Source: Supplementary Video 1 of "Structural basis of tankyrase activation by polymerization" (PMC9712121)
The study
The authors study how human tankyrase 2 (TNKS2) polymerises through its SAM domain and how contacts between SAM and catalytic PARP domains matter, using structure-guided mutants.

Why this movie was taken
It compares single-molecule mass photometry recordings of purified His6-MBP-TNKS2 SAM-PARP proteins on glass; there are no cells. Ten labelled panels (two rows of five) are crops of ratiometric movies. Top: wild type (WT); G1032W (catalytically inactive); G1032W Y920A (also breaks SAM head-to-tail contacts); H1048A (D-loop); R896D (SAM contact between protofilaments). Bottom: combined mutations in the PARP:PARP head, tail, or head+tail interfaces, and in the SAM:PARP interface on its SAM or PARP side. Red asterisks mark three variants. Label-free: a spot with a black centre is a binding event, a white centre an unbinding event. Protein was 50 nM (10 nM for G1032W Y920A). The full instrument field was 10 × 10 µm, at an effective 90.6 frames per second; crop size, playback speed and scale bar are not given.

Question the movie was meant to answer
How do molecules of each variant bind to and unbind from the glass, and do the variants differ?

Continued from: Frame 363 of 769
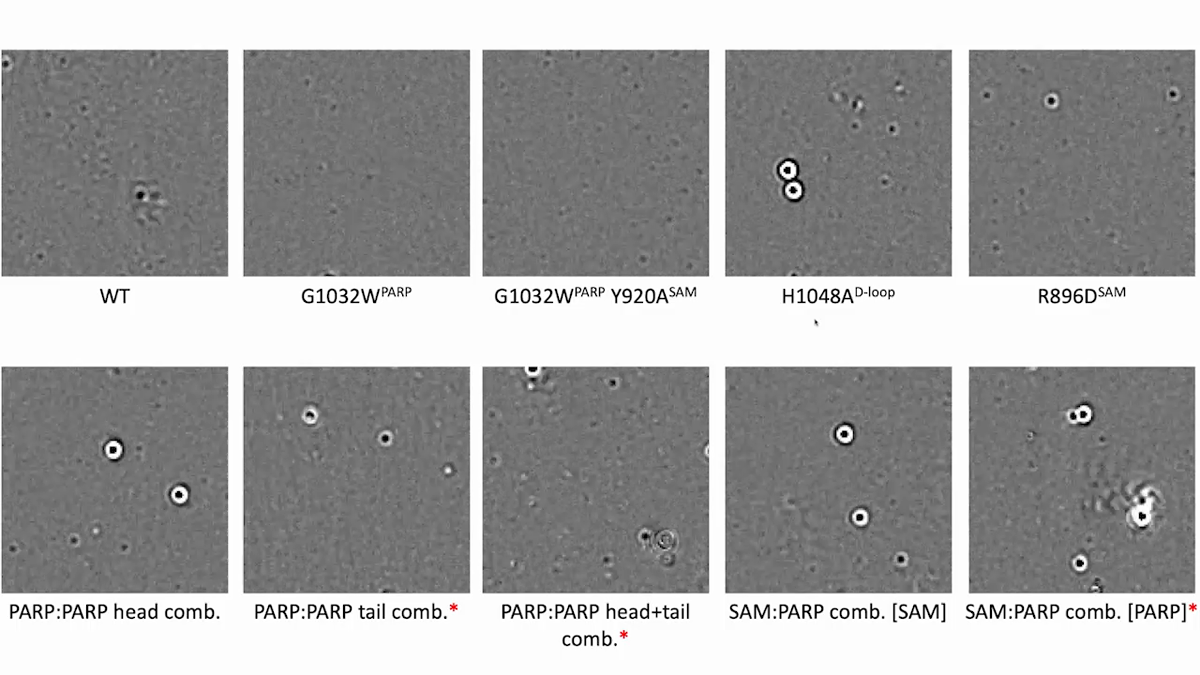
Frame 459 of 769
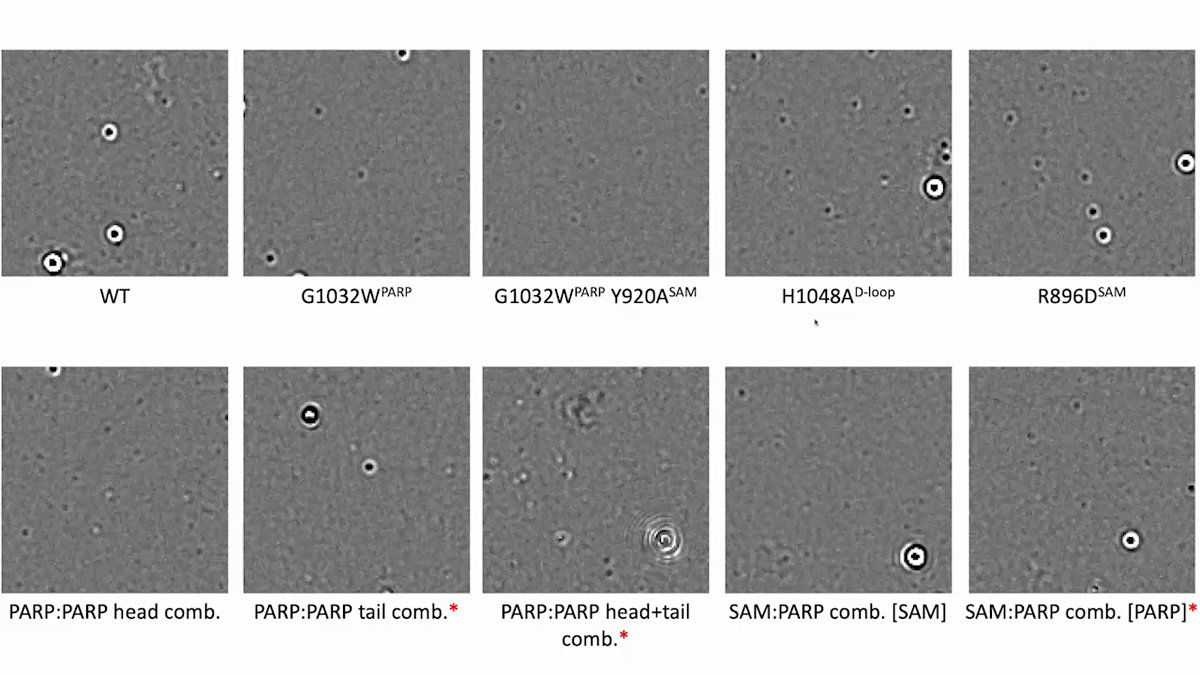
Hovering large material repeatedly turns into strong landings. In the head+tail mutant this happens twice, mottling giving way to very strong ringed landings at nearly the same place, and the tail mutant does it once at its edge. In the PARP-side mutant, a bright object weakens to ripples, returns with dark centres, fades, reappears as faint mottling beside a strong landing, brightens again and is finally gone. One hovering aggregate changing height could do this, but successive aggregates fit too.

R896D keeps receiving modest to strong landings, so disturbing its contact between protofilaments does not prevent fairly heavy particles. These may be oligomers still joined by SAM head-to-tail contacts. G1032W Y920A, which lacks those contacts, lands frequently but almost always as faint, single-unit-like spots, although its protein is five-fold more dilute.

The SAM-side mutant receives its densest shower of strong landings early, thins out twice with bursts between, and ends with one. H1048A is busy, then slows. WT delivers several strong landings, falls quiet, then ends with three more, consistent with irregular delivery. The tail mutant's fixed particle again alternates contrast.

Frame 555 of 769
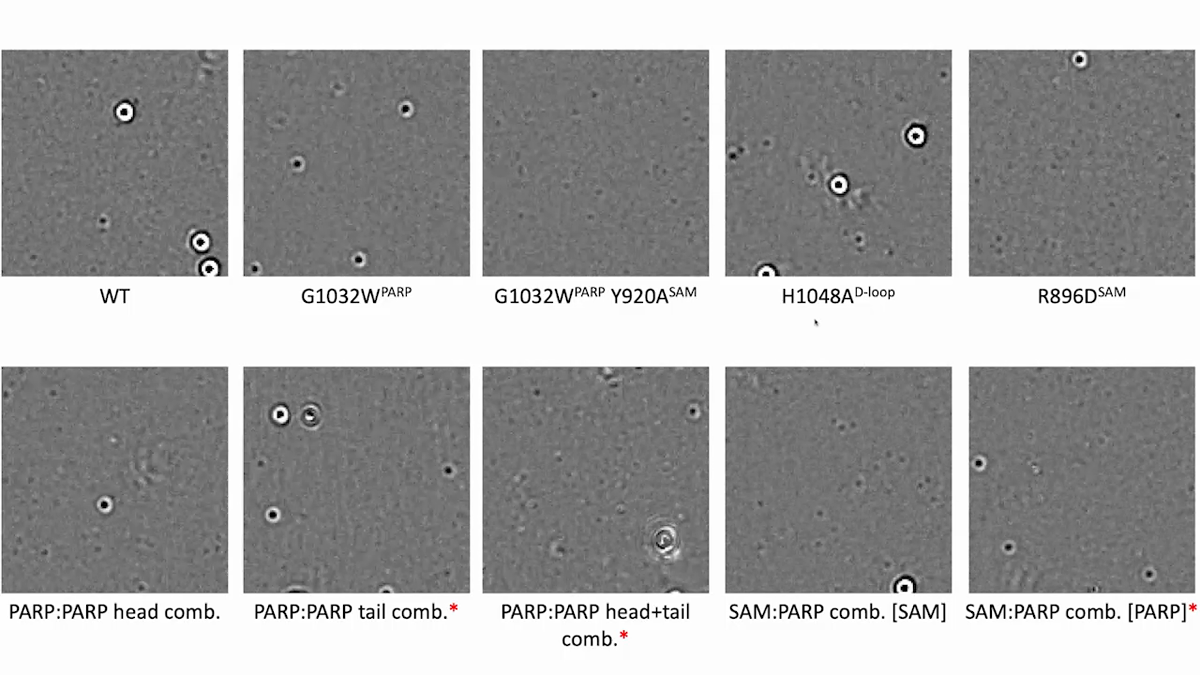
Large material reaches the head mutant more prominently than its earlier brief patches. Faint ripples appear near one edge, a bright mottled object lies closer to the middle and turns dark, and only weak ripples remain by the end. One aggregate probably drifted in and lifted away or settled, although separate visitors are possible. With WT showing the same behaviour, such material still cannot be blamed on broken PARP:PARP contacts.

H1048A receives a dense burst of heavy particles, slows, then recovers, ending with a strong landing inside a mottled patch. This fits a large assembly touching down. WT stays quiet for most of the interval before three strong arrivals. The SAM-side mutant delivers repeated strong landings, and R896D about as many strong ones as WT, separated by quiet spells. G1032W Y920A continues to land as faint spots only.

In the tail and head+tail mutants, new particles land beside the fixed ones, which keep fluctuating in place. Those neighbours are probably independent arrivals, not growth of the stuck particles. The head+tail mutant also repeats the sequence of mottling followed by a strong ringed landing. The PARP-side mutant's large object does not clearly return.

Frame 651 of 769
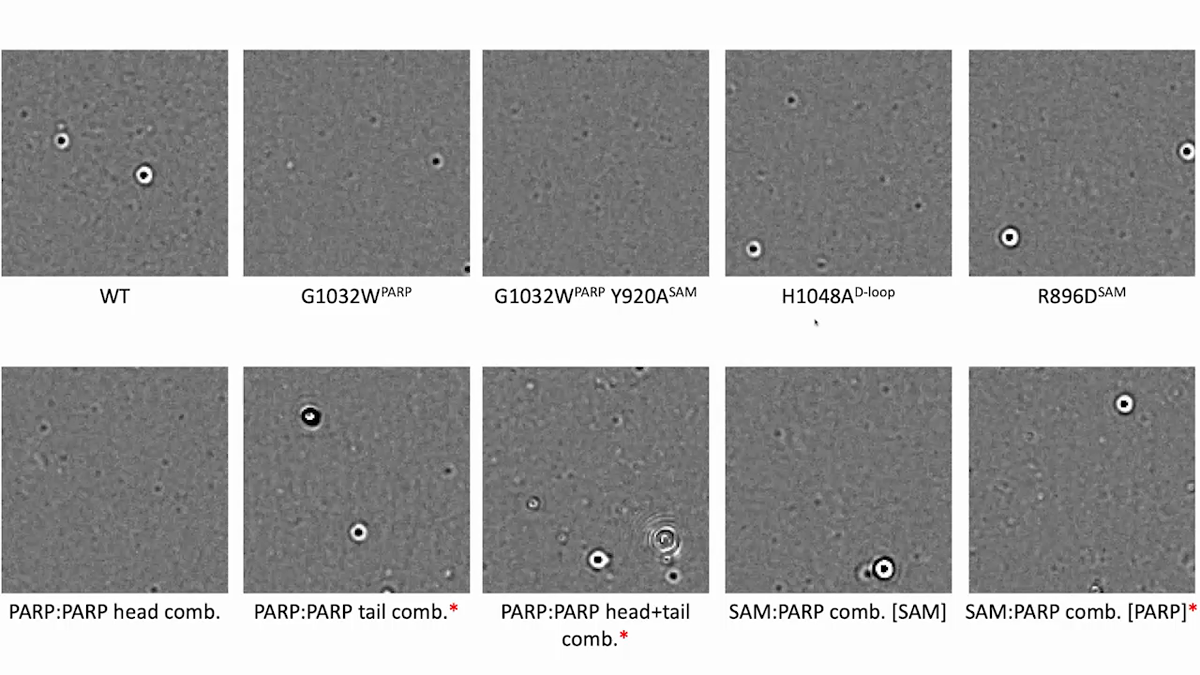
The head mutant completes a hovering-to-landing sequence: the ripples brighten into a mottled patch, which becomes a very strong ringed landing and then a close strong pair at the same place. The large material had therefore not departed, and probably touched down, possibly in two pieces. Other strong landings follow before the field quietens.

Large material also returns to R896D, as a mottled patch that is gone before strong arrivals at other positions. The PARP-side mutant shows a brief mottled patch in a new place, then discrete landings. Hovering material is thus shared by WT and several mutants, and does not diagnose a particular broken contact.

H1048A sustains strong arrivals until late, whereas WT falls silent midway and recovers. The SAM-side mutant receives an exceptionally strong landing after a lull, probably an especially heavy particle. G1032W Y920A shows one strong landing among many faint ones.

The tail mutant's fixed particle keeps alternating between dark- and white-centred phases. Repeated unbinding and rebinding at one site would look like this, as would wobbling, and the movie does not separate them. Small white-centred spots also stay frequent elsewhere in the tail and head+tail mutants. The head+tail mutant's stuck particle weakens, then regains rings in place.

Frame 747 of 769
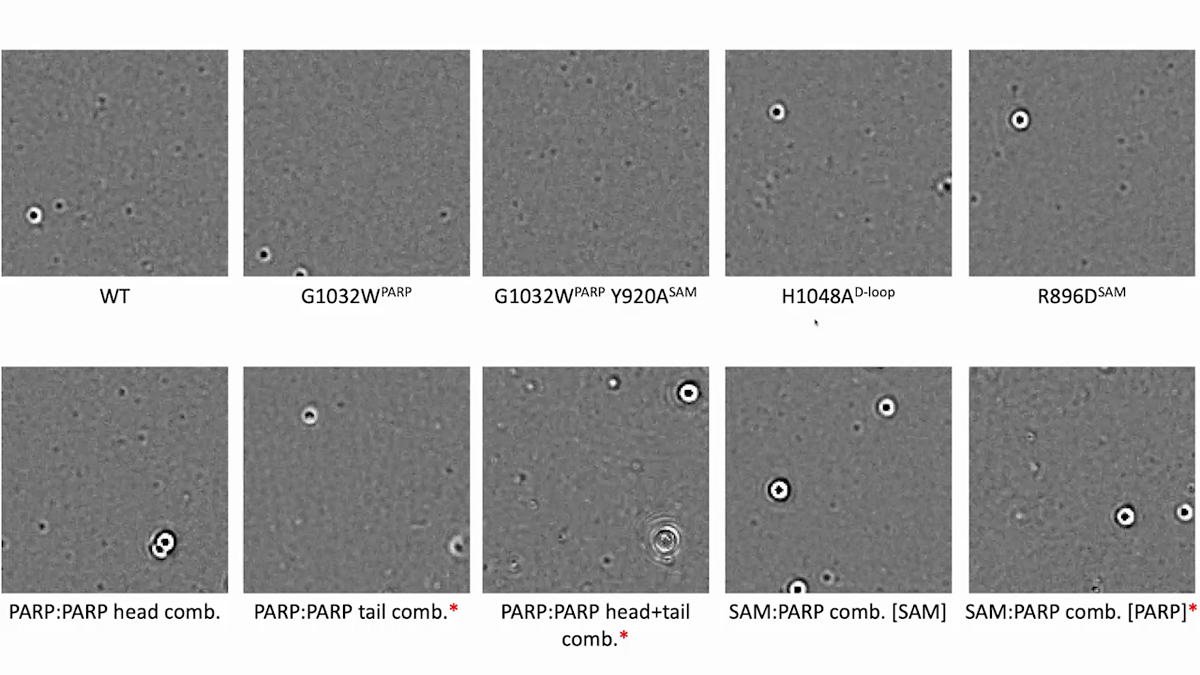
G1032W delivers a sustained run of heavy particles. Five modest-to-strong landings appear almost together, and others follow at new positions before only modest ones remain. Catalytic inactivity therefore does not stop oligomers forming, whereas G1032W Y920A shows only faint spots. That contrast fits Y920A breaking SAM head-to-tail stacking, though its five-fold dilution still prevents a firm conclusion.

Large material briefly visits the SAM-side mutant as a mottled patch, and strong landings follow elsewhere. In the PARP-side mutant, ripples at one edge grow into a dark, mottled object and then vanish, probably an aggregate approaching and then leaving or settling. In the head mutant, mottling gives way to one exceptionally strong ringed landing at the same place. The field then goes quiet and ends with an overlapping pair, either two near-simultaneous arrivals or one extended assembly. H1048A, usually the busiest, falls almost empty for a stretch and then recovers, so even its delivery is irregular. WT and R896D keep receiving discrete particles.

The tail mutant's fixed particle repeatedly swaps contrast, by tethered motion or repeated release and rebinding, and the head+tail mutant's stuck one blurs then regains rings. Small white-centred spots outnumber dark ones in the head+tail mutant.

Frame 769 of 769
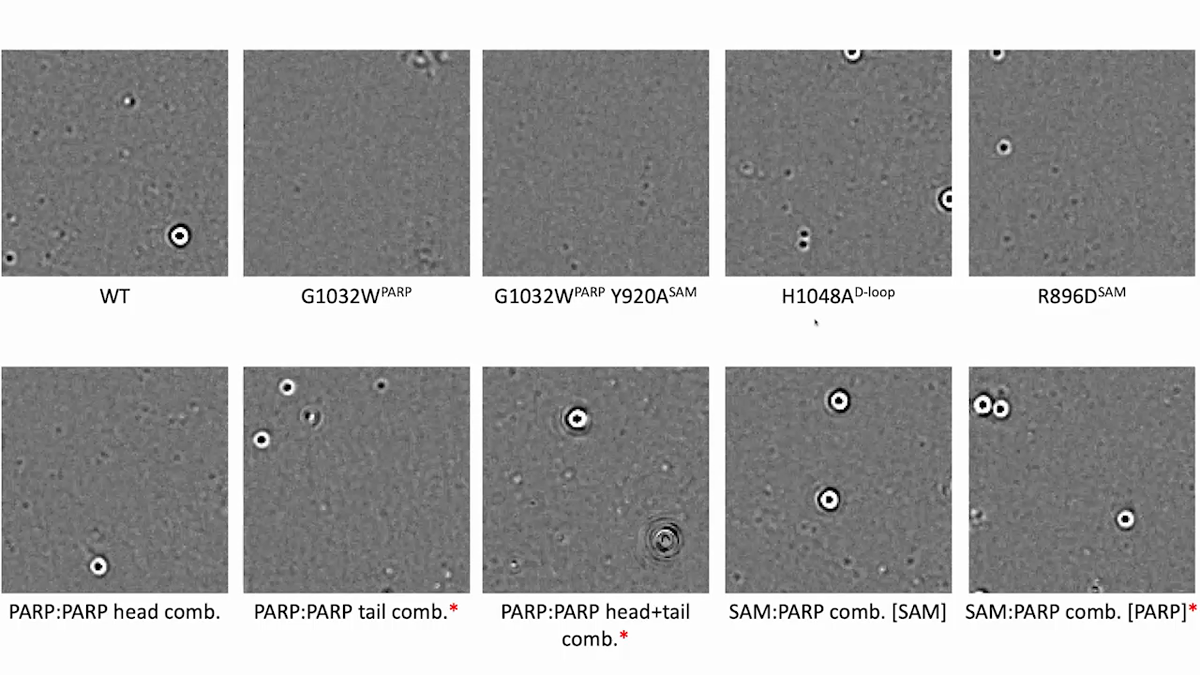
Heavy particles keep landing irregularly to the end in nearly every variant. WT is almost silent before a final strong landing, and the PARP-side mutant delivers several, falls quiet, then gains a close pair and a third. G1032W gains two strong landings late, then empties except for mottling. In the head mutant, one member of the overlapping pair briefly outlasts the other, favouring two separate arrivals over one extended assembly.

The tail mutant changes most. A short row of dark, pale and dark spots appears beside a persistent particle, then vanishes as strong landings arrive elsewhere. The pale spot could be one molecule unbinding or shifting a short distance. The persistent particle turns white-centred, then mixed, as wobble or renewed release would give. The head+tail mutant's ringed object also weakens and recovers in place.

G1032W Y920A still lands as faint spots only. Overall, fewer than one in fifty of its landings is strong, against about four in ten for G1032W and one in eight for WT. That fits lost SAM stacking, although its five-fold dilution also favours single units.

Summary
Tankyrase 2 SAM domains stack head to tail, so purified SAM-PARP protein can exist as single units or heavier oligomers. These diffuse to the glass and stick. Each landing gives a transient dark-centred spot, stronger for heavier particles, that fades once the molecule stays put. Times are frame numbers because playback speed is unknown.

From frame 1, landings are irregular in every variant. Most are faint and of similar strength, probably single units, with fewer strong ones, roughly four or more times stronger. H1048A receives the most strong landings, about three times as many as WT. Around frames 129–141, heavy particles arrive in bursts, with clustered landings in H1048A and large ringed objects in the head+tail mutant. Large mottled material, probably aggregates near the surface, appears in nearly all 50 nM samples, for example R896D (11–19), WT (205 and 335), the head mutant (241, 541 and 575) and the PARP-side mutant (253 and 439). It often precedes a strong landing at the same place. Some sites keep switching between dark- and white-centred, most obviously in the tail mutant to frame 769.

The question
The variants bind alike in kind but differ in mass and release. Unbinding is clearest in the three asterisked mutants. Excluding the two large fixed particles, white-centred spots are about as frequent as dark ones in the tail and head+tail mutants and about 0.6 times in the PARP-side mutant, against 0.3 or less elsewhere. Many recur at the same site, as repeated unbinding and rebinding would. Attached particles that wobble also give white centres [PMC12875028], so not every one is a release. A WT pair at 129–137 looks like one particle hopping.

Binding differs most between G1032W, where about four in ten landings are strong, and G1032W Y920A, where fewer than one in fifty are. The double mutant is not silent: it lands as often as G1032W, but as faint single-unit-like spots. Y920A makes the isolated SAM domain monomeric [PMC4980433], which fits, although five-fold dilution also favours single units. WT and the head mutant have about one strong landing in eight; R896D and the SAM-side mutant have about one in five. Strong spots are clipped in the display, so masses cannot be read from the movie.

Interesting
1. Heavy particles often land as close pairs or clusters (H1048A, 133; PARP-side, 137 and 769; WT, 555). One extended assembly might attach at several points, or a larger one might break up. Confidence is low, since pair members sometimes fade separately and chance is possible. Compare pair distances and timing with random simulations, and image the same sample by electron microscopy.

2. Mottled material hovers near the glass before a landing in the same place (head, 575–583; G1032W, 347–355; head+tail, 415–421). It could be aggregates, filament bundles or condensates. I am fairly sure it is large mobile material, but not of its nature. Centrifuge or filter the samples, run buffer and MBP-only controls, and check by light scattering and electron microscopy.

3. Mutations at the PARP tail interface and on the PARP side of SAM:PARP go with frequent release, while the head and SAM-side mutants do not show it. Perhaps these mutations change which surface meets the glass, rather than how filaments form; confidence is low. Repeat on a differently treated glass and without MBP, and compare dwell times.

4. G1032W Y920A occasionally lands strongly (19, 85, 235, 615) despite broken SAM stacking, and the particle at 235 later leaves a white-centred spot. Residual contacts, PARP-mediated association or contaminants could explain this. Record both G1032W proteins at matched concentrations.

